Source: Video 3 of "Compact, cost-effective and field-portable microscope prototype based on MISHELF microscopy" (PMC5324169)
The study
The authors build a portable lensless holographic microscope that lights the sample with three lasers at once (infrared 780 nm, red 660 nm, blue 405 nm), records one colour-camera hologram per time point and computes a phase image from it. They test it on a resolution target, live sperm and flowing microbeads.

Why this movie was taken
It is one of four versions of a live swine sperm recording, made with blue light alone or all three wavelengths, each in positive or negative phase contrast. From the file order this should be the three-wavelength, positive phase contrast version; no label in the frames confirms it. Diluted semen is in a counting chamber 100 µm thick. There is no stain: grey level shows computed phase, not fluorescence. Single panel, field about 300 × 300 µm, no scale bar or clock. Heads are about 6 × 9 µm and cells about 55 µm long. About 2 s were recorded with a 90 frames/s camera (about 10 ms per frame), played slowed at 12.5 frames/s.

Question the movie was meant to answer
How do moving sperm cells, their heads and tails, and the background appear in phase images from this prototype?

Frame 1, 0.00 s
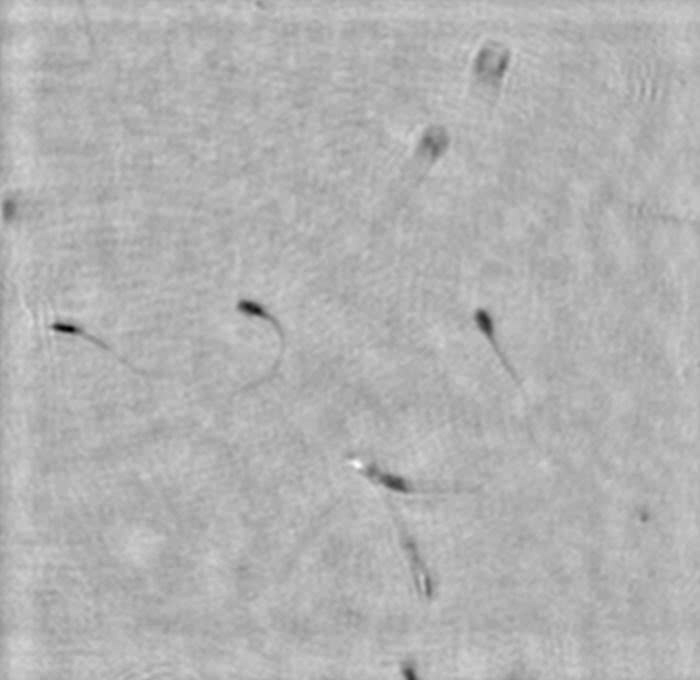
Boar sperm are swimming cells built from a flat, paddle-shaped head packed with condensed DNA, a midpiece sheathed in mitochondria, and a long flagellum. In mammalian sperm generally, dynein motors slide the axoneme's microtubule doublets using ATP, and this sliding becomes bending waves that travel from the neck to the tip and push the cell head-first. The recording tests whether stain-free phase can follow heads and thin, beating tails through a 100 µm deep chamber. Contrast comes from optical delay, so the dense, thick heads stand out darkest while the flagella fade toward their thin ends.

At this instant the cells are sparse and variously oriented. One sperm left of centre holds its flagellum in a deep, one-sided C-shaped bend, while the sperm to its right has a nearly straight tail and the one near the left edge a gentle curve. These could be different beat phases or different motility states; one frame cannot say which cells are swimming. The leftmost head looks narrower than the others, probably because its flat face is turned edge-on. Two blurred heads in the upper field probably lie at other depths. Below centre, elongated cell profiles lie close together or overlap in projection, and whether they touch is unclear.

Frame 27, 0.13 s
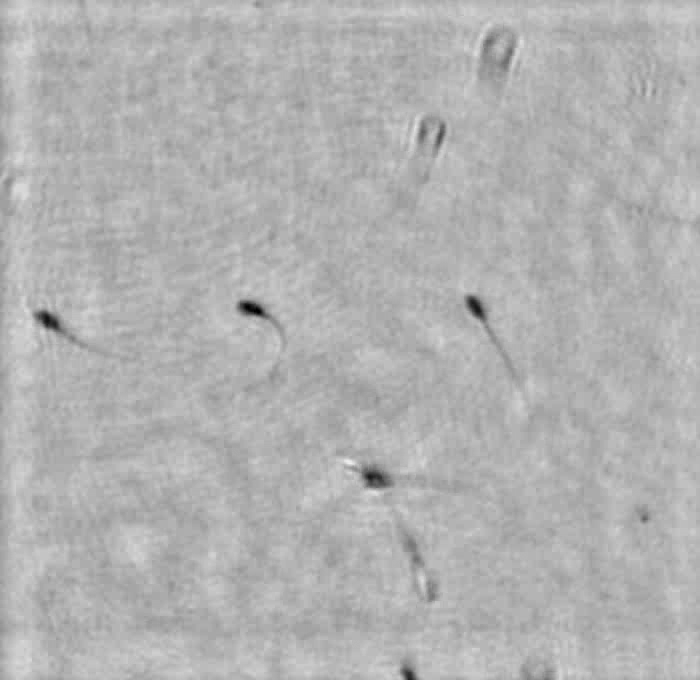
Motile sperm now separate from a non-progressing one. The leftmost and right-hand cells each swim head-first by about one head length (roughly 8 µm, or about 60 µm/s), pushed by flagella whose curvature changes as they go. Their heads also turn: the right-hand head goes from broad to a thin edge near 0.07 s and back to broad, while the leftmost opens from narrow to broad. This supports the earlier edge-on reading and suggests rolling about the long axis, driven by a beat with an out-of-plane component, though rocking is possible. Face to edge to face would be about half a turn in 0.13 s.

The C-bent sperm keeps its head in place and its curve nearly fixed, so it is probably immotile or stuck to the glass; hyperactivation would sweep that bend. The two blurred upper cells advance more slowly in projection. Below centre, one head advances toward its neighbour, but overlap and shifting phase contrast hide any contact.

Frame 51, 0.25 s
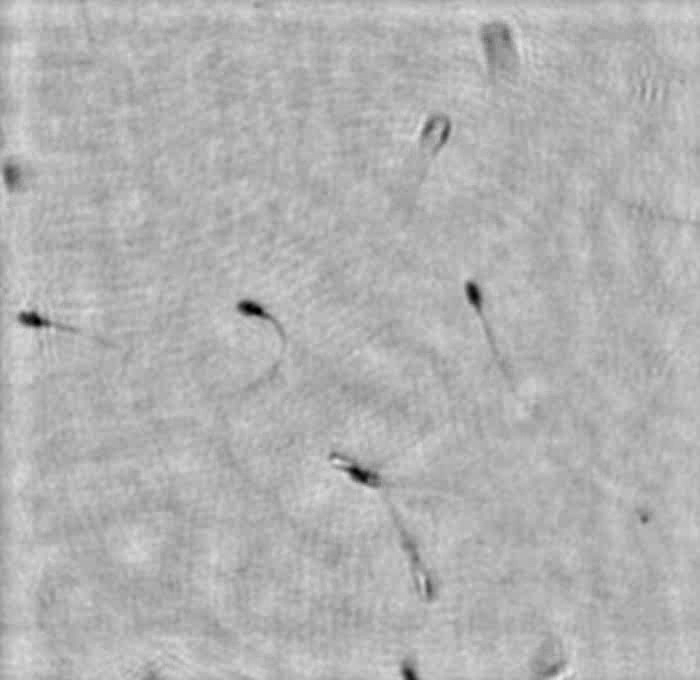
The two progressive sperm keep rolling as they swim, and the rhythm is now clearer. The right-hand head is edge-on and almost invisible at about 0.17-0.18 s, roughly 0.12 s after its last edge-on view, and is broad by 0.21 s. If each broad-thin-broad cycle is half a turn, it spins at about 4 turns per second; alternating rocking could look similar. The edge-on head leans about 25° more to one side than it did last time, as expected if opposite edges are being presented. The leftmost head also thins and reopens. Both heads swing sideways as they turn, probably recoiling against the bending flagellum, so not all of the stroke becomes forward travel: the leftmost cell gains about 7 µm and the right-hand one about 6 µm.

The C-bent sperm shows no visible beat for a second interval, which strengthens the immotile or stuck reading. Below centre, the dark head moves another 5-6 µm and overlaps its neighbour end to end in projection, but could still be passing above or below it. Bright-dark reversals there are probably phase-reconstruction jumps, not cell changes.

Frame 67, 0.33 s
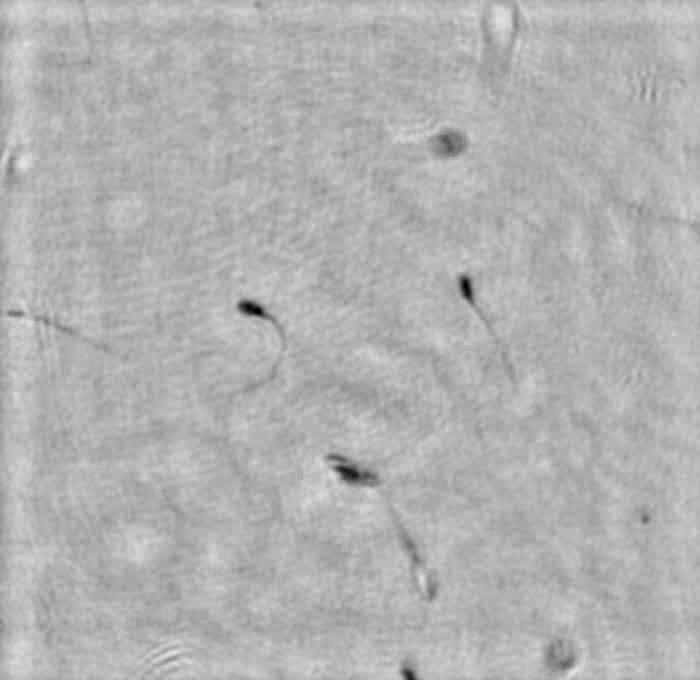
The right-hand sperm completes another step of its roll as its flagellum bends and straightens again. Its head narrows and pales almost to background at about 0.29-0.30 s, then returns dark at 0.31 s and broader by 0.33 s. This comes about 0.11 s after the last edge-on view, so the rhythm holds at roughly 4-5 turns per second if each cycle is half a turn. The edge-on head again lies at the angle it had two steps earlier, so the full posture repeats about every 0.24 s. The head has not lost material: turned edge-on, it probably delays light by enough to wrap or upset the computed phase. The leftmost head, now near the field edge, thins and nearly vanishes in the same way while its tail stays visible. The right-hand cell gains about 3 µm.

Below centre, the dark head advances about 4 µm and now lies partly alongside its neighbour, more like sliding past than stopping end-on, though their depths are unknown. The upper blurred cell's trailing shadow swings round, suggesting it is turning. The C-bent sperm still shows no clear beat.

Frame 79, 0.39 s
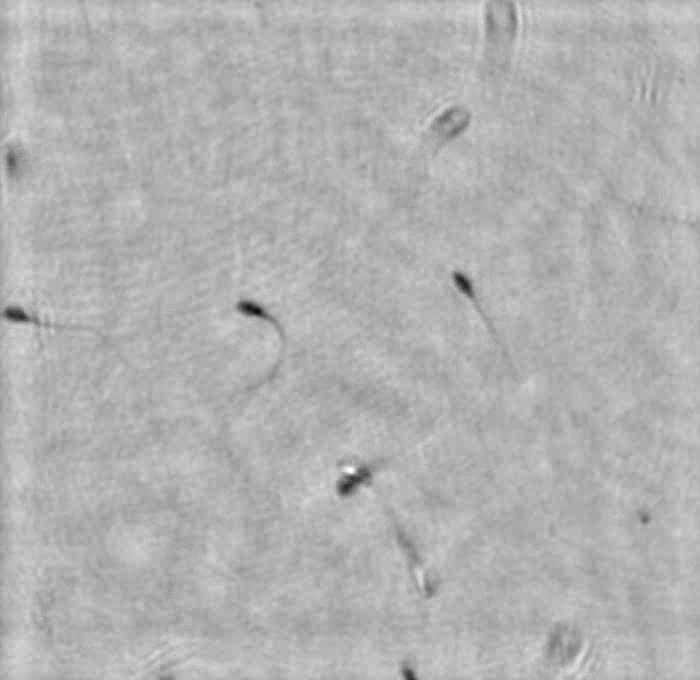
The moving sperm below centre briefly gains no ground and swings its head instead. Its head turns round beside its neighbour, reaching a steep tilt at 0.39 s, while its faint flagellum swings the opposite way. Its head centre still shifts about 4 µm, mostly sideways. A pause of 0.06 s is only about two beats, so recoil against the flagellum could hide the forward travel and the pause need not mean that the neighbour blocks or holds it. The bright spot between them is probably a phase-reconstruction jump.

The right-hand sperm gains only about 3 µm. Its tail arches at about 0.35 and 0.38 s and straightens at 0.36 and 0.39 s, and its head rocks in step, probably recoiling against the beat. That hints at roughly 30 beats per second, though three samples per cycle is barely enough. The leftmost head opens from edge-on to broad as it moves about 3 µm to the field edge. The upper blurred cell shifts and turns to a new heading, while the C-bent sperm remains still.

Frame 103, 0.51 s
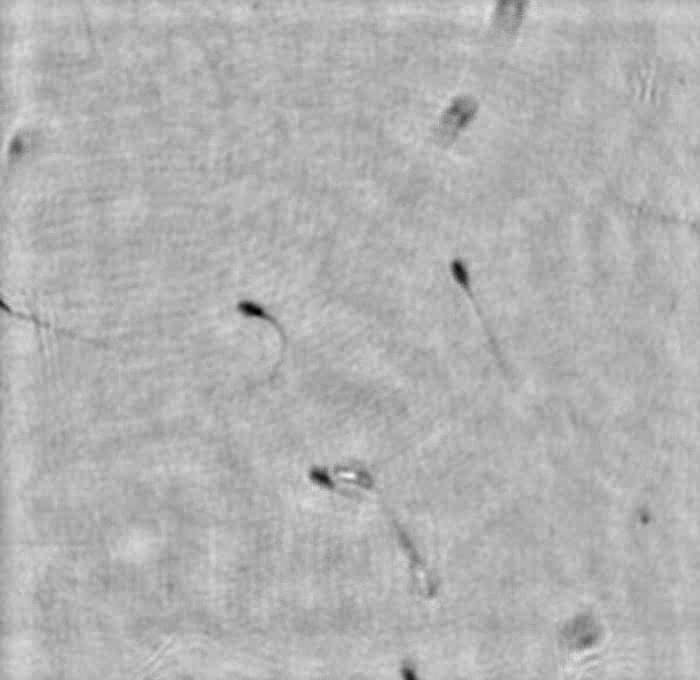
The moving sperm below centre gets clear of its neighbour: its head turns onto a new heading, goes pale and striped at about 0.42-0.46 s, then reappears compact and dark beyond the neighbour, about 12 µm further on. The neighbour stays in place throughout. The pause before this was brief, so sliding past, possibly at a different depth, fits better than adhesion. The pale phase is probably the head rolling edge-on, though overlapping phase patterns could also cause it.

The right-hand sperm goes edge-on at about the same time, 0.14-0.15 s after its last thin view, and is broad by 0.49 s. That suggests nearer 4 turns per second. It gains only about 5 µm as its axis swings slightly. Most of the leftmost sperm's head leaves the field, with its tail following.

Several blurred cells also shift by about 5-9 µm, so motility is not confined to the focused layer. The C-bent sperm still does not beat.

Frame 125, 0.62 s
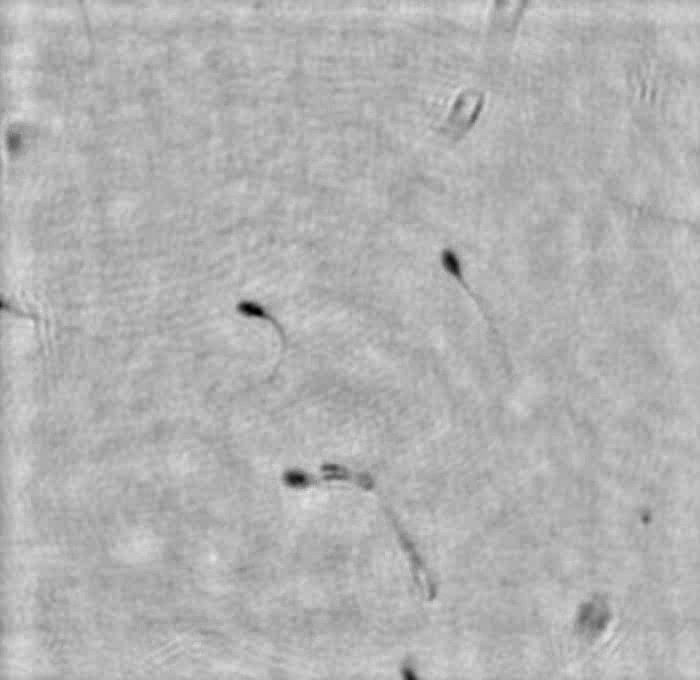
The sperm below centre swims clear of its neighbour, and its head now reveals a roll much like that of the right-hand cell. It gains about 9 µm (roughly 85 µm/s), and a gap opens behind the head while the neighbour makes no headway, so passing now looks secure. Its head thins to pale stripes at about 0.56 s and turns bright at 0.57-0.58 s before darkening again, about 0.13 s after its last pale phase. The brightening is probably a phase wrap as the head turns edge-on.

The right-hand head also nearly vanishes at about 0.56 s and is broad by 0.62 s. The C-bent sperm stays dark and still throughout, and the blurred lower swimmer flashes at its own shorter interval of about 0.10-0.11 s, which argues against a whole-image flicker. Both focused rhythms fit about 4 turns per second if each cycle is half a turn; their coincidence is probably chance. The right-hand cell gains about 5-6 µm.

The neighbour's upper end flips from bright to dark between 0.58 and 0.62 s without moving off. The last of the leftmost sperm's head or neck leaves the field edge, with its flagellum still bending. The blurred lower cell moves about 8 µm.

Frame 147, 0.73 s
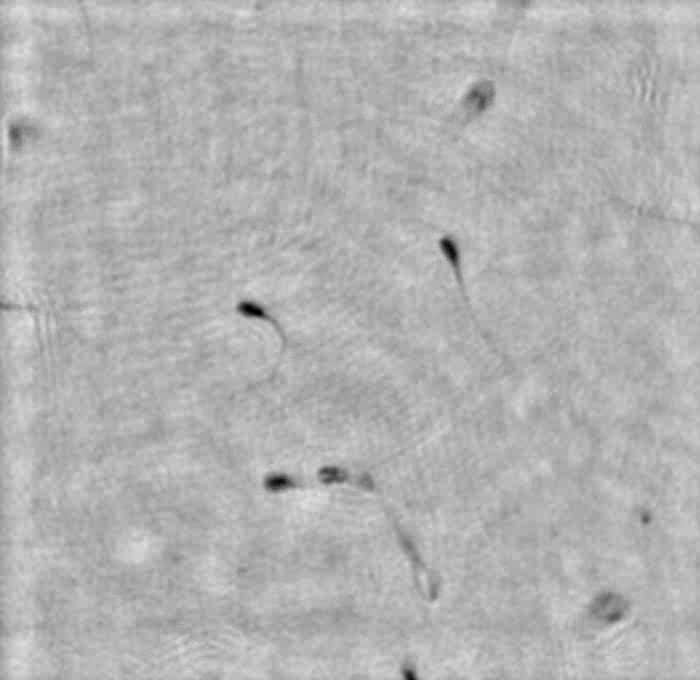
The sperm below centre keeps swimming clear, and its head shows how hard the flagellum pushes sideways. The head swings roughly 40° off its heading at 0.64 s and is back near line by 0.66 s, probably recoiling against a single beat. The cell still gains about 8 µm (around 70 µm/s) while its neighbour stays in place.

The right-hand head narrows by 0.66 s, is almost invisible at 0.68 s, a thin sliver at 0.70 s and broad again at 0.73 s, so its roll again fits about 4 turns per second. It advances about 5 µm. The lower head pales at almost the same moment, 0.68-0.70 s, for the second time running. The neighbour and a blurred cell also brighten near then, but the blurred upper swimmer has brightened only about every 0.24 s (0.17, 0.42, 0.65 s) and the blurred lower one about every 0.11 s. These cells keep different rhythms, so one shared reconstruction flicker does not explain the fades; two focused cells rolling at similar rates is likelier. The C-bent sperm stays dark and motionless.

The two blurred swimmers advance about 6-9 µm, and the leftmost sperm now shows only its tail.

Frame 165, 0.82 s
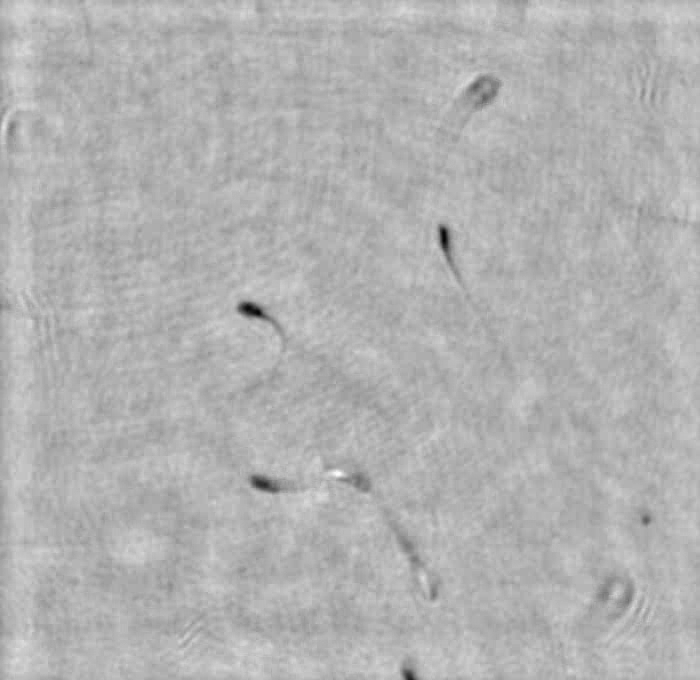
The two focused swimmers keep rolling as they advance about 6 µm (lower) and 4 µm (right-hand). The lower head turns pale and striped at 0.79-0.81 s, and the right-hand head narrows at 0.79 s, fades at 0.80-0.81 s and returns thin and dark at 0.82 s. Each fade comes about 0.1 s after the last, still fitting 4-5 turns per second if each cycle is half a turn. The two cells remain in step to within about 0.02 s, yet the right-hand head is still dark when the lower one first fades, as separate phase wraps in each cell would give.

The lower head also shifts sideways by about 2 µm from frame to frame, probably recoiling against a beat of roughly 30 per second, close to the sampling limit. Its neighbour does not advance, but its upper end flips between dark and bright about every 0.07-0.08 s: dark at 0.73, bright at 0.75-0.76, dark at 0.78-0.80 and bright at 0.82 s. That is faster than the swimmers' fades, so it probably moves on its own rhythm rather than being nudged by the passing flagellum. The C-bent sperm stays still, while the leftmost sperm's tail has almost left the field.

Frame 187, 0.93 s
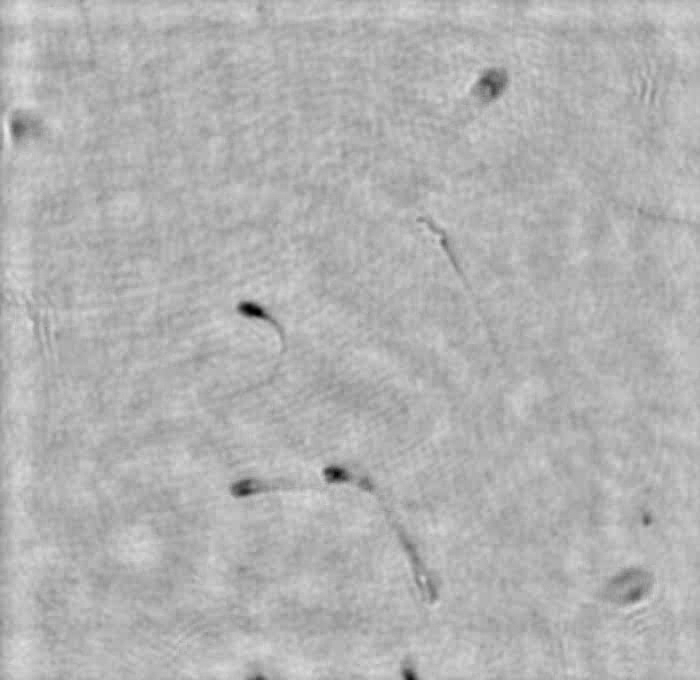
The two focused swimmers complete another step of their roll while their flagella keep driving them forward. The lower sperm gains about 8 µm (roughly 75 µm/s), drawing away from its neighbour. Its head stays dark until 0.89 s, turns bright and hollow at 0.91 s and is dark again by 0.93 s. The right-hand sperm advances about 6 µm, its head swinging from side to side between 0.82 and 0.90 s, probably in recoil against the beat. Its head then dwindles to a faint outline at 0.91-0.93 s while the tail stays visible.

Both fades again come about 0.11 s after the last. The repeated coincidence is striking, since these distant cells should not share a rhythm, but the motionless C-bent sperm stays dark and the blurred swimmers fade at other intervals, so similar roll rates with chance alignment remain the simplest reading.

The neighbour makes no headway, but its upper end does not keep still: compact and dark at 0.85-0.88 s, it turns narrow, patchy and in line with its shaft at 0.90-0.91 s and is compact again at 0.93 s. A live but restrained cell could do this. Two blurred swimmers shift about 3-6 µm, and the dark head cut by the lower edge stays where it has been from the start.

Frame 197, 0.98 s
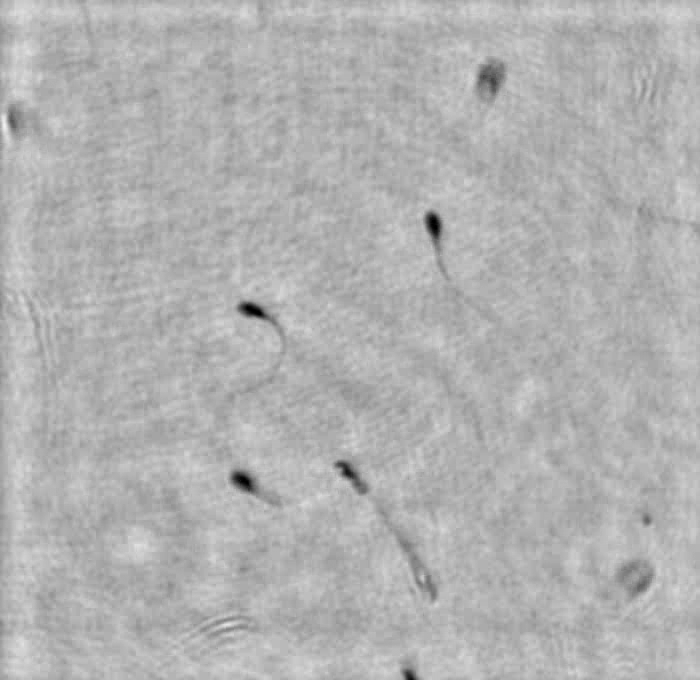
The right-hand sperm turns its head face-on again while its flagellum swings it sideways. The head reappears thin and dark at 0.94 s and is broad by 0.97-0.98 s, so opening from edge to face takes about 0.05 s, near 4-5 turns per second if this is rolling. Its axis then swings about 30° as the straight tail bends, probably recoil, and the neck gains little ground.

The lower sperm's head also swings, rising and falling by about 4 µm while its midpiece tilts the opposite way. The pattern repeats about every three frames, again suggesting roughly 30 beats per second, with only about 2-3 µm of net advance.

The stationary neighbour's upper, head-like end stays compact until 0.95 s, then turns narrow and patchy in line with its tail from about 0.96 s. It took up the same posture at 0.90-0.91 s, so this is a repeated movement, probably of a tethered live cell, though a phase jump is possible. The dark head at the lower edge and the C-bent sperm remain still.

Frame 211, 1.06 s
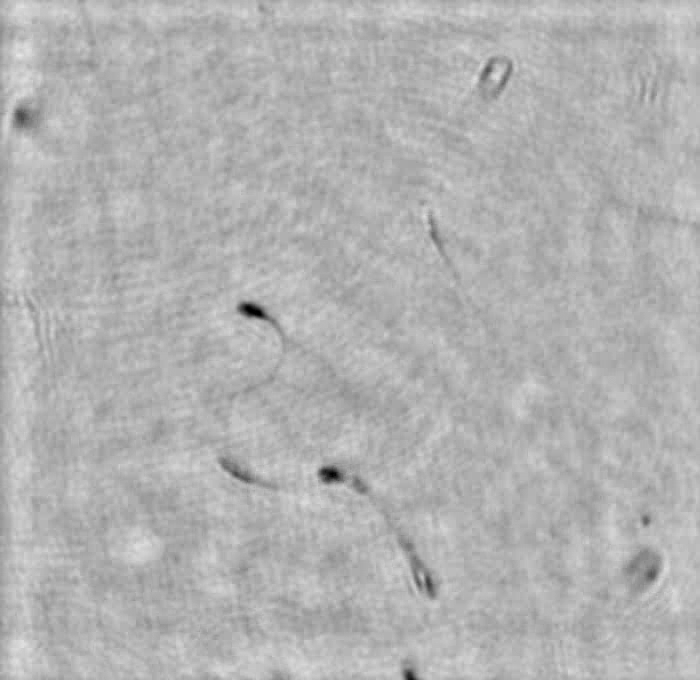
The two focused swimmers complete another quarter-turn or so, face to edge. The right-hand head is broad until 1.02 s, narrows at 1.03-1.05 s and is a faint sliver at 1.06 s, about 0.14 s after its last fade, so near 4 turns per second if this is rolling. Its head gains less than 1 µm in this interval, because the sideways swing cancels its forward travel. The lower sperm's head swings steep, flat and steep again as its tail tilts with it, probably recoiling against the beat, then pales to a thin crescent at 1.06 s. Its head shifts about 7 µm, part of it sideways.

The stationary neighbour's upper end stands across its tail line at 1.02-1.03 s, is compact and dark at 1.05 s and now points away from its midpiece. This reversal favours a tethered, living sperm that keeps rocking, though a phase jump is possible.

The upper blurred head turns hollow in the same frame as both fades, but it does so only about every 0.22-0.24 s, so it coincides with just some of the swimmers' fades and need not share a cause with them. The C-bent sperm's own curve remains still.

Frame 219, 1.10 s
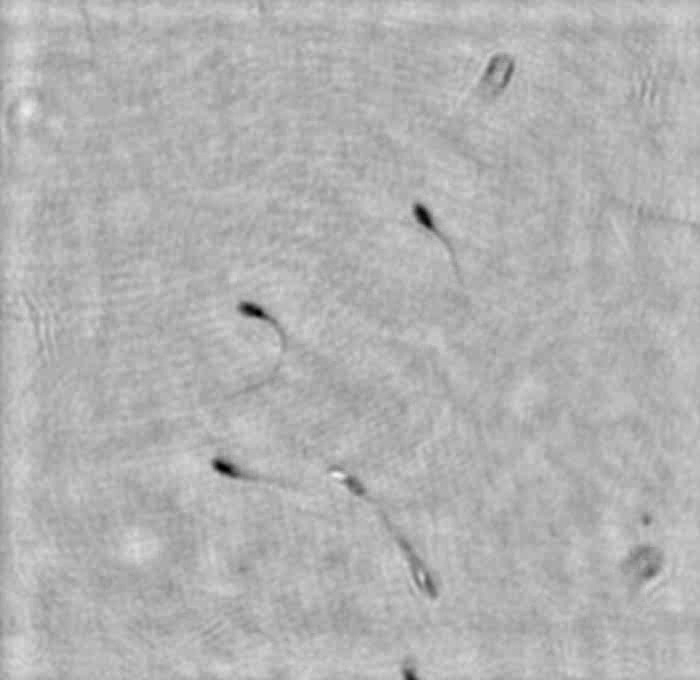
The two focused swimmers turn their heads from edge back toward face while their flagella keep bending. Both heads stay faint through 1.07 s, thicken at 1.08 s and are solid and dark by 1.09 s. That is faster than the roughly 0.05 s opening seen earlier, so the roll is probably uneven, or a phase wrap makes the return look abrupt. By 1.10 s the right-hand head has swung about 20° from its 1.09 s heading as the tail curves behind it, consistent with recoil. Each cell gains only about 3-5 µm, partly sideways.

The tethered neighbour does the reverse: its compact head shrinks at 1.08 s and is a narrow bright streak, back in line with its midpiece, from 1.09 s. This second reversal strengthens the reading of a living, rocking sperm. Because it pales as the swimmers darken and the C-bent cell stays unchanged, a single shared reconstruction shift becomes less likely. The blurred head at the far left also flips to bright at 1.10 s, probably a phase wrap.

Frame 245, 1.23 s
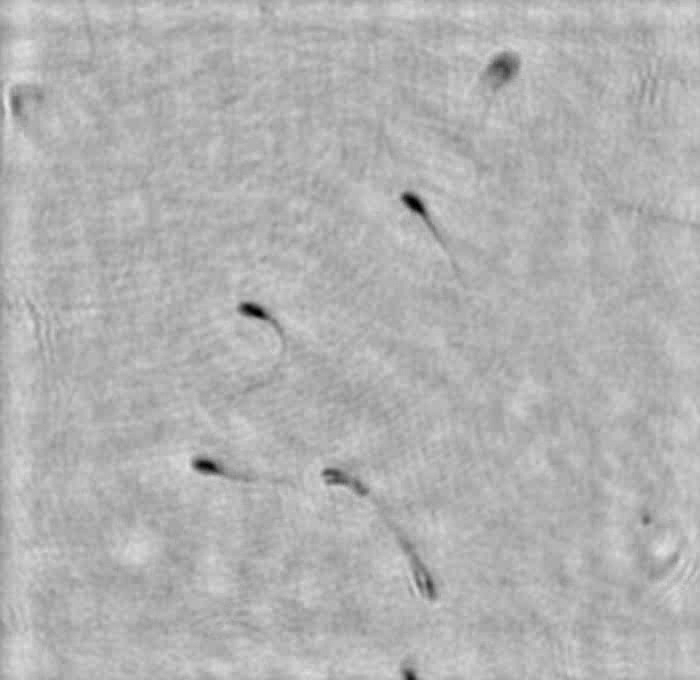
The two focused swimmers complete another step of their rolls while their flagella drive them on. The right-hand head stays broad to 1.16 s, is a thin blade at 1.18-1.21 s and is broad again by 1.23 s. The lower head is still dark at 1.18 s, pale and striped at 1.21 s and dark by 1.23 s, so its fade begins later than its companion's narrowing. These steps come 0.12-0.14 s after the last, near 4 turns per second if each is half a turn. The right-hand cell gains about 7 µm and the lower one about 9 µm (55-70 µm/s), the lower head tilting one way then the other, probably in recoil.

The tethered neighbour's head turns compact and dark at 1.14-1.16 s, bright at 1.18-1.21 s and patchy dark by 1.23 s, while its midpiece stays put. This quicker alternation suits repeated rocking, but a head sitting near a phase-wrap threshold would need only slight tilts. One blurred swimmer near the right edge moves about 8-10 µm; the C-bent sperm remains still.

